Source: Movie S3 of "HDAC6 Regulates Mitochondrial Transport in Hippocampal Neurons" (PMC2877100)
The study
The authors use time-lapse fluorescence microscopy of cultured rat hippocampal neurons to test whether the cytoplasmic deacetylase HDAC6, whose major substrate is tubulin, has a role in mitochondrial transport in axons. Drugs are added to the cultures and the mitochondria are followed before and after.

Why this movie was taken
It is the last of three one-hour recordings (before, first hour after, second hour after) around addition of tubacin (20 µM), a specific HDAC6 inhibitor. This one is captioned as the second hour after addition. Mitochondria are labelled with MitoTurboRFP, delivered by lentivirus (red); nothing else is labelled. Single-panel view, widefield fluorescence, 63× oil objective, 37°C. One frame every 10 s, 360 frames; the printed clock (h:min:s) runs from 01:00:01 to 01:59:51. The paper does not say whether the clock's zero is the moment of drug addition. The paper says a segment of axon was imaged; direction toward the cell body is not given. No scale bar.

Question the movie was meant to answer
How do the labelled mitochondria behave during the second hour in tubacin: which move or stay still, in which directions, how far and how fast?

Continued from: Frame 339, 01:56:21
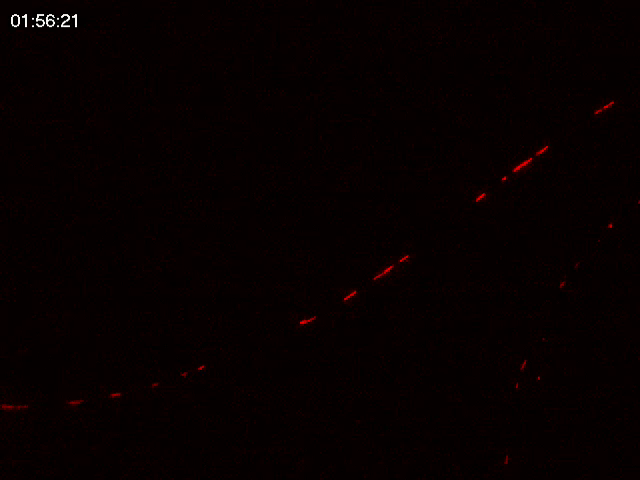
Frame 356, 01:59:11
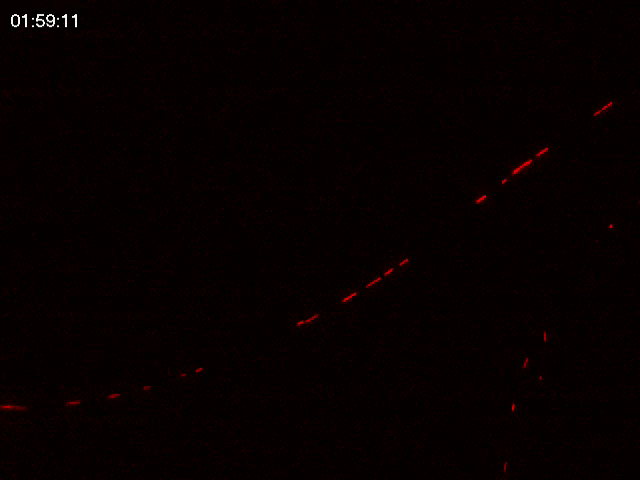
Motors in the main axon draw the inward-moving mitochondrion fully over the near member of the middle pair, then probably pull it back. Their joint outline shortens by 01:57:21, extends again on the approach side by 01:57:41, and by 01:59:11 resolves into two. Opposing motors could explain this return. An exchange of places or fission after contact would look similar, so brief fusion is not excluded. The slow traveller has not emerged beyond the elongated mitochondrion, so it may be docked or fused there. One small rod near the row's end, which has been creeping outward, shifts about its length farther by 01:58:11, so it is not firmly anchored.

The second neurite carries traffic both ways. One mitochondrion runs, pauses from 01:57:21 to 01:58:11, then runs again to overlap a small neighbour; another makes shorter hops the same way. A fainter one travels oppositely at roughly 0.05–0.1 µm/s (rods again assumed 1–2 µm), apparently passing a stationary mitochondrion before nearing the field edge. A newcomer enters at the other field edge by about 01:58:31 and runs that same opposite way, meeting the hopping one head-on by 01:59:01. The larger middle rods and tight group otherwise stay put.

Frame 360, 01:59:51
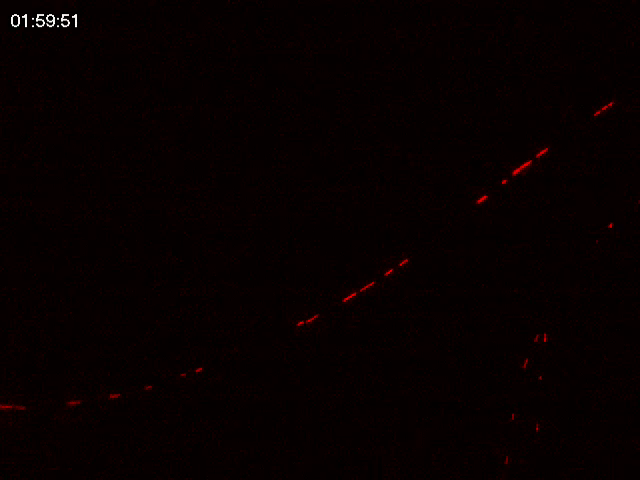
Motors keep working in this axon to the end of the second hour in tubacin. In the main row, the mitochondrion that parted from the middle pair slips farther back toward the second middle rod, by under half its length and only after 01:59:41. This strengthens the reading of a motor-driven reversal, although exchange with the rod it met is not excluded. The slow traveller has not emerged from the elongated mitochondrion, and most larger rods stay parked.

In the second neurite, the newcomer and the small hopping mitochondrion it met head-on separate by 01:59:21, each probably continuing its own way, so opposed cargoes pass here too. The newcomer overlaps the next rod by 01:59:33 and probably emerges beyond it by 01:59:51, at roughly 0.1–0.25 µm/s (rods again assumed 1–2 µm), ending beside another mitochondrion. A further arrival runs the same way on the separate, converging line by 01:59:51, which supports two close processes, or one with well-separated tracks.

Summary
Axons distribute mitochondria by motor transport along microtubules, with anchors holding many in place; MitoTurboRFP shows only the organelles. In this second hour in tubacin, most larger rods in the main axon keep their places, as at 01:00:01 and 01:59:51, while a smaller pool, mostly small mitochondria, travels past them. Two run the whole row toward its end by 01:04:41 and about 01:06:30, and opposed traffic follows by 01:08:39. From 01:10 to 01:30, travellers mainly shuttle, pause, reverse and pass each other. Another fast run crosses the row between 01:31:30 and 01:34:50. After 01:37, inward traffic becomes prominent: one mitochondrion goes from near the row's end to the tight group by about 01:49, then creeps to the elongated mitochondrion by 01:54:51. A second leaves at 01:47:50, reaches the middle pair by 01:56:03, then probably backs away. The second neurite, perhaps two processes, carries repeated fast runs and two-way traffic. Opposing motors, probably kinesin and dynein, explain the reversals, but neither is visible.

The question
Largely answered for this axon. Most large rods stay nearly still; a few small or rod-sized mitochondria move both ways (01:05:19, 01:08:39, 01:44:32). They typically travel at 0.05–0.3 µm/s with pauses, and up to perhaps 0.7 µm/s, if rods are 1–2 µm. Distances range from under one rod length to the whole visible row. Identities are often inferred across overlaps, and anterograde and retrograde cannot be assigned without the soma. About eleven passages through the long empty stretch occur this hour, roughly half each way. In the companion recordings of the same axon, about four occur in the hour before the drug and about fifteen, all toward the row's end, in the first hour after. Traffic therefore rose after tubacin, and this hour keeps much of it with more return movement. The counts are rough, because background and focus differ between recordings. An axon given the inactive analogue niltubacin showed only zero to two mid-field passages per hour, before and after. Two axons fit, but cannot prove, an effect of HDAC6 inhibition.

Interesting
1. Travellers pass parked rods and each other (01:44:32, 01:53:03, 01:54:21), usually leaving those rods behind. Separate tracks could allow this. Passage is fairly certain, but brief fusion is not excluded. Test: photoactivate the matrix of one mitochondrion and follow label exchange, with microtubules labelled.

2. The slow traveller merges in outline with the elongated mitochondrion at 01:54:51 and never visibly emerges, and the elongated one stays about a quarter brighter. The extra organelle has probably stayed there, fused, docked or overlapping; confidence in fusion is low. Test: the same matrix-exchange assay, with and without mitofusin knockdown, plus super-resolution imaging.

3. A small mitochondrion near the row's end creeps outward by about six of its own lengths between 01:03:20 and 01:59:51, far slower than motor runs, while its parked neighbours shift by about one length or less. Drift of the whole axon is therefore unlikely; loose anchoring or rare short runs could explain it. Confidence is high for the displacement, low for the cause. Test: track it with syntaphilin depletion or acute motor inhibition.

